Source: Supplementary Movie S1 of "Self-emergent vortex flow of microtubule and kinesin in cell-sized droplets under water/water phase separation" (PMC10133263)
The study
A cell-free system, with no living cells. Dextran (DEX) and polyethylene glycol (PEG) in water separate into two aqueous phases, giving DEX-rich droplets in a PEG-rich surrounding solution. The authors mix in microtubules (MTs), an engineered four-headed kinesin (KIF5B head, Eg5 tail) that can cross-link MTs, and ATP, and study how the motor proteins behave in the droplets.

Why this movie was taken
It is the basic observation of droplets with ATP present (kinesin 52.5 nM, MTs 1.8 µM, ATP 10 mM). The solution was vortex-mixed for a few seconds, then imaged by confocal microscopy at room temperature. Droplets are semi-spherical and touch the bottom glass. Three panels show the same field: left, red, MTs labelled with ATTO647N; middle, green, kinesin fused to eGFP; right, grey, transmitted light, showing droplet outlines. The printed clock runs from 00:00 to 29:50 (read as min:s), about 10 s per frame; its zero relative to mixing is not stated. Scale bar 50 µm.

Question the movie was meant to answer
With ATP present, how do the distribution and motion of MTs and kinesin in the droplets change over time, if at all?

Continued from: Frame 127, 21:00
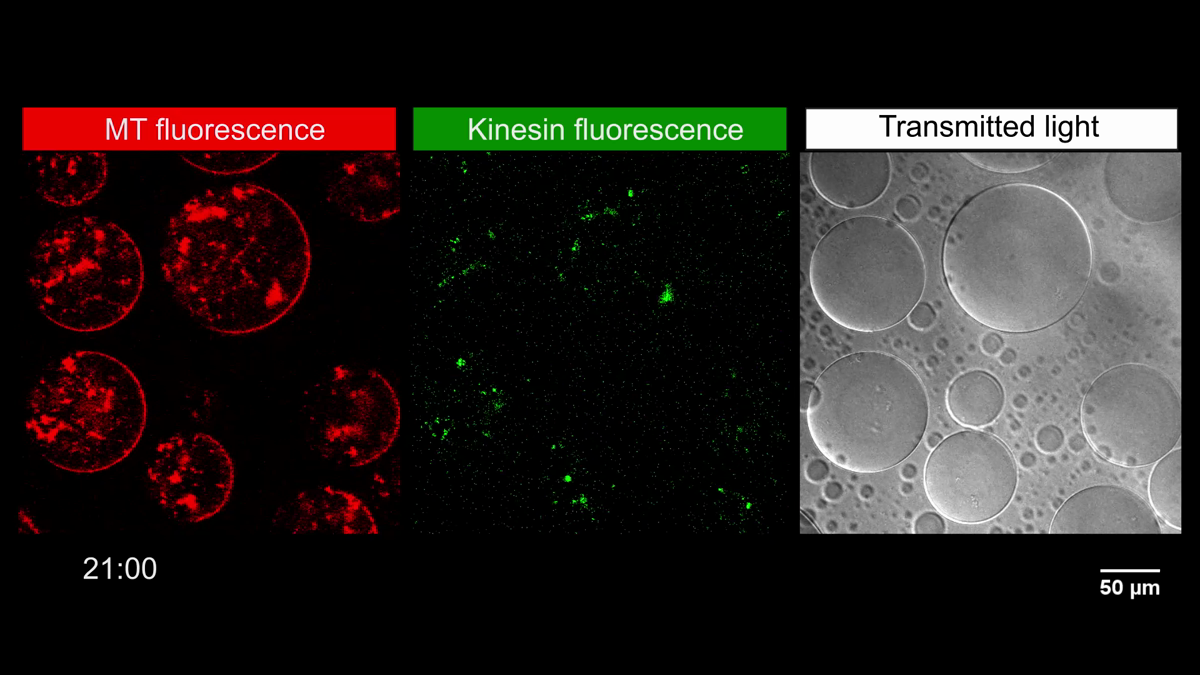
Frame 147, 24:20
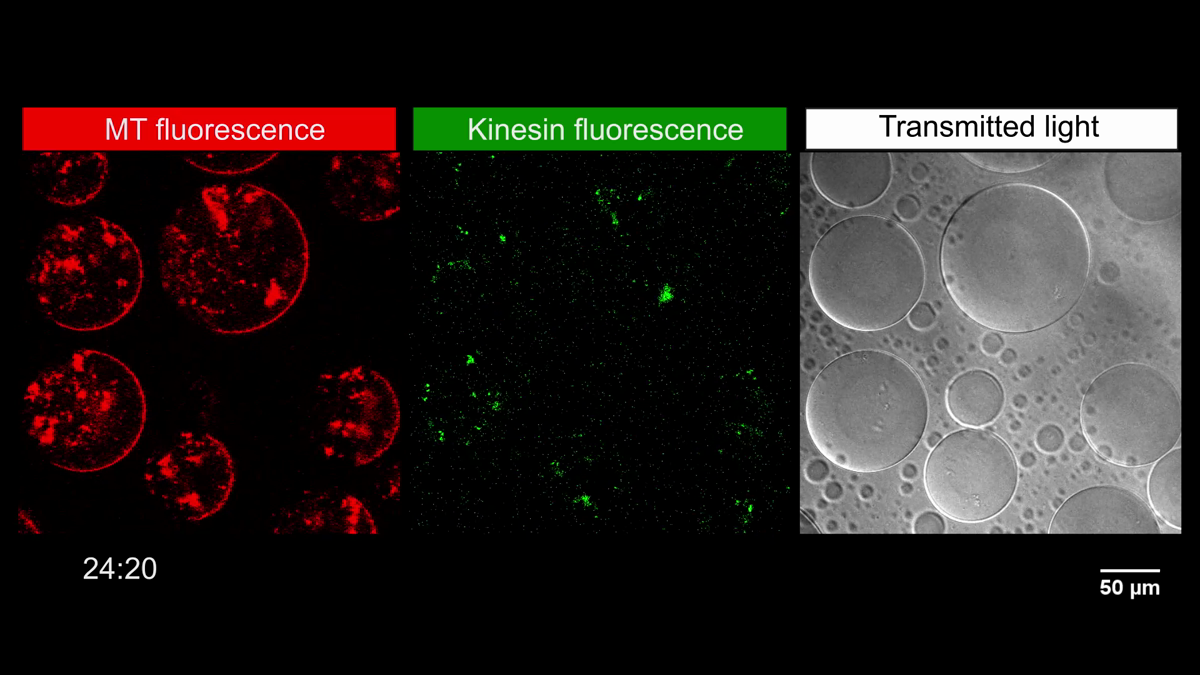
The vortex turns the largest droplet's long bundle faster than before, by roughly 70° in 200 s, most of it after about 22:10. The bundle keeps its length of about 40 µm and its kinesin spots, so motors stay attached, and its centre is carried about 13 µm until its outer end reaches the interface. The clump left at the side loosens and fades as the stream spreads it, or it leaves the plane. A second, opposite whirl begins to show on the other side of the central stream, as expected when one jet feeds return flow along both sides.

The dense patch near the bright rim stays put with kinesin concentrated on it; its grains in transmitted light, faintly present since the first minutes, are now sharper, suggesting a more compact aggregate. The bright rim covers only about half of this droplet's outline, and it is brighter than at the start while the other half is almost bare, so interfacial filaments have gathered into a cap.

In the upper-left droplet the central strand shortens into a compact mass and its kinesin line breaks up. Condensation and transport therefore coexist, and undiminished streaming suggests ATP is not exhausted. A small droplet at the lower-left droplet's edge vanishes at about 22:00, probably by coalescing.

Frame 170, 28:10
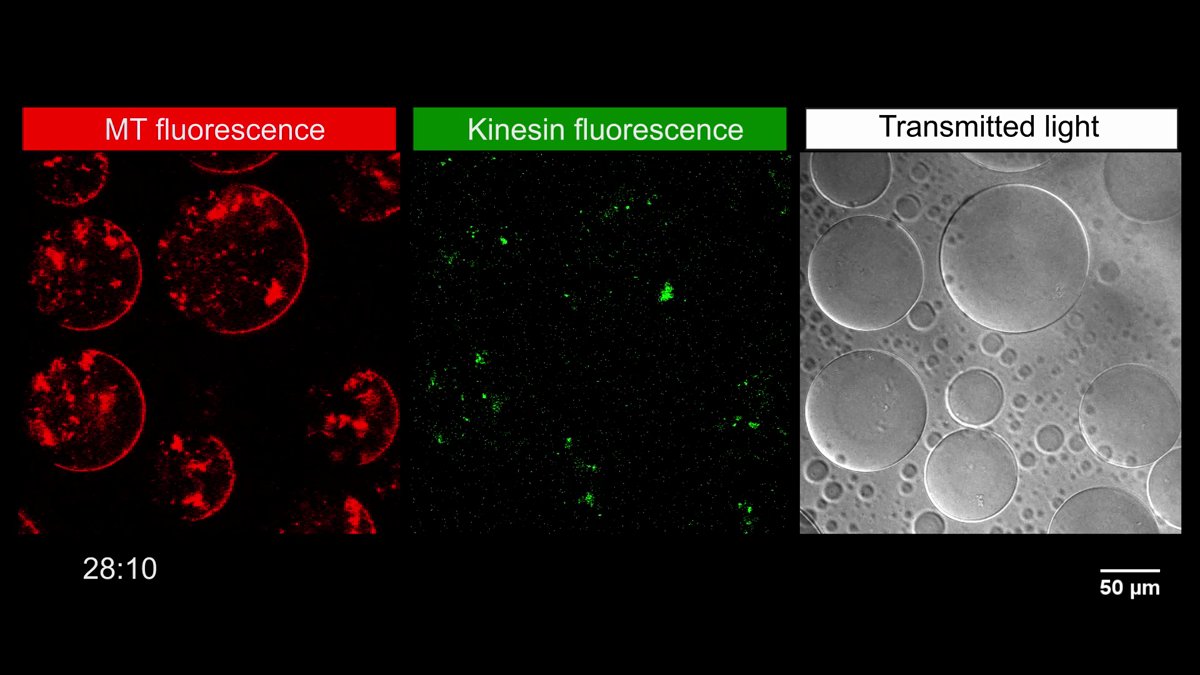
The largest droplet now holds a pair of opposite whirls: microtubules stream through the middle away from the bright cap, split at the bare interface, and return along both sides toward the cap. The long bundle keeps turning in the clockwise whirl, by about 70° at a steady pace, until it lies roughly parallel to the boundary. It does not dock there; its centre stays about 20 µm inside and almost fixed, as expected at the core of a vortex. Kinesin on it breaks into a row of spots, so motors remain attached.

Elsewhere clumps ride the return flow with their kinesin. One moves about 17 µm along the small lower droplet's edge at 70 nm/s, and the lower-left droplet's top clump creeps several micrometres toward its cap at about 40 nm/s. Both lie in the half that turns clockwise; filaments in the other half of the largest droplet turn the opposite way, so the droplets are not all spinning in one sense. Their axes do agree, however, so something shared may set the direction even if motors supply the force.

The right-edge droplet regains a branched aggregate, with kinesin spots brightening over it, so its earlier decline was not permanent dispersal; clumps have regrouped or returned to the plane.

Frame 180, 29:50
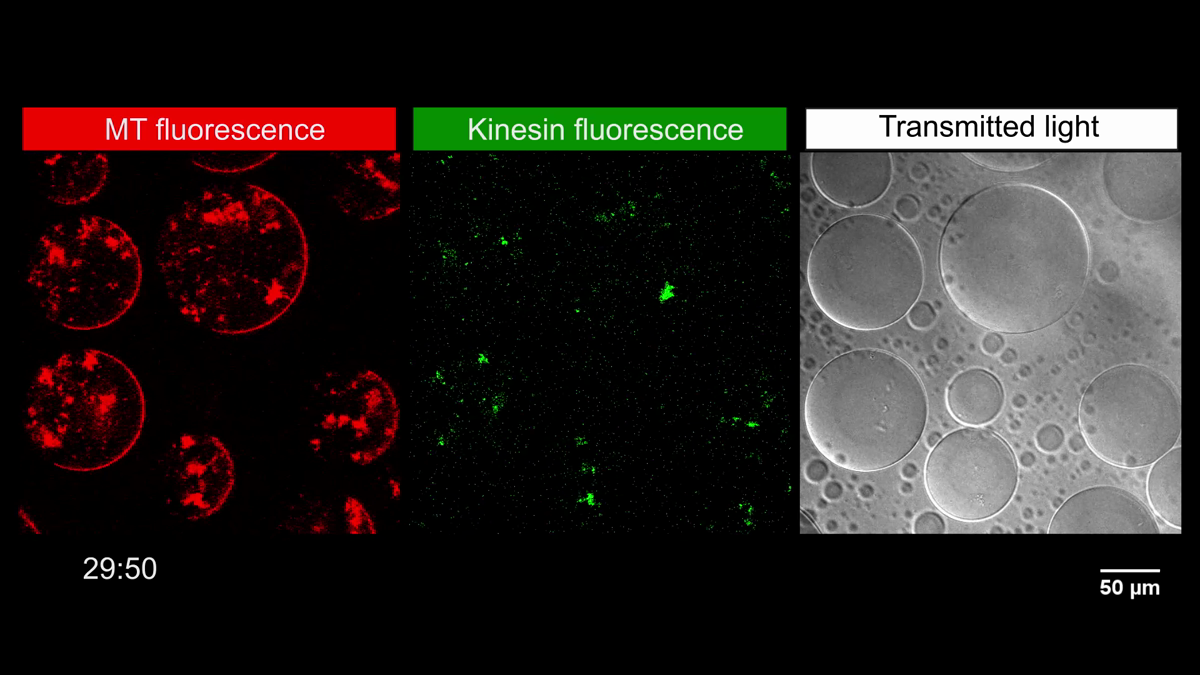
The microtubule–kinesin networks are still circulating as the movie ends, at nearly the same pace. The largest droplet's long bundle turns another 25° or so in 100 s, close to its earlier rate, and stays inside the whirl rather than at the interface, while its kinesin spots blur into a weaker patch. The dense kinesin-rich patch near the cap holds its place. In the small lower droplet a microtubule clump and its kinesin travel 8–9 µm further along the edge, and the top clump in the lower-left droplet creeps a few micrometres toward the cap.

Over 30 minutes the dispersed mesh has become several coarse aggregates per droplet, many carrying concentrated kinesin, and the rim has drawn back from nearly the whole outline to a bright cap over roughly half of it. Early single swirls have given way to vortices fed by a stream away from that cap. That pattern fits motors contracting an interfacial microtubule layer toward one pole, with fluid returning through the middle, rather than collapse into one central aster. Viscosity would stop this flow almost at once without a drive, so late movement suggests ATP still powers it; only a matched ATP-free control could prove that.

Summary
Dextran-rich droplets hold microtubules in membrane-free compartments, where motors with heads at both ends can cross-link them. At 00:00 a speckled mesh fills the droplets, a thin microtubule rim lines the interface, and kinesin is faint and scattered. By 03:40–09:50 the mesh coarsens into clumps. At first the contents of some droplets turn as one swirl (about 40–50 nm/s), which weakens within ten minutes. From about 07:30 a central stream develops, and by 14:00–28:10 it forms vortices: in the largest droplet material moves through the middle at 60–80 nm/s and returns along the interface, eventually on both sides. The long bundle there turns about 300° between 07:30 and the end, carried by one whirl. Meanwhile the rim retreats from the side the stream reaches and brightens on the other, forming a cap over roughly half the outline. Kinesin concentrates on a dense patch beside that cap. Motors contracting the interfacial microtubules toward the cap, with return flow through the middle, probably explain this; crowding and settling may add to the clumping. Droplets stay round, and several small ones vanish, probably by coalescing.

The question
The movie answers the descriptive part. With ATP present, microtubules go from dispersed mesh to aggregates plus a one-sided cap, kinesin from diffuse speckle to fewer, brighter clusters on microtubule clumps, and the contents organize into persistent vortices of tens of nm/s, still running at the end (compare 00:00, 09:50, 14:00 and 28:10). It does not prove that ATP-driven stepping is the cause, because no ATP-free or motor-free droplets are shown. Three observations favour motors: viscosity would stop undriven flow almost at once; small droplets in the PEG-rich phase show little motion, typically 2–5 nm/s, though they may sit on the glass; and in another recording of the study, with the same ATP but twice the microtubules and slightly less kinesin, clumps form yet move only 2–3 nm/s. Clumping therefore does not by itself make flow. Only one plane is imaged, total microtubule signal in it falls through bleaching or loss from the plane, and single steps are unresolved.

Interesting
First, the rim opens on one side and gathers on the other while clumps slide along the interface toward it. In other work, actin and myosin at droplet interfaces given ATP also break symmetry into directed cortical motion, which is absent without ATP (PMC7349012). A contractile interfacial layer is my preferred reading, but kinesin on the rim is only faintly above the interior here. Cutting the rim with a laser, or imaging kinesin there more sensitively, would test it.

Second, kinesin concentrates strongly on one patch in the largest droplet, which keeps its place as the droplet drifts roughly 9 µm, so it may be stuck to the glass. Lying outside the stream may let it keep collecting motors. I am confident of the enrichment, less of the cause; photobleaching recovery and passivated glass would test it.

Third, the stream and cap point the same way in the large droplets, and in the study's two other flowing samples. Opposite whirls within one droplet rule out simple shared spinning, but a common cue, such as tilt or slow outer flow, may pick the axis that motors then power. The agreement is clear, its cause unknown; rotating the sample during imaging would test it.

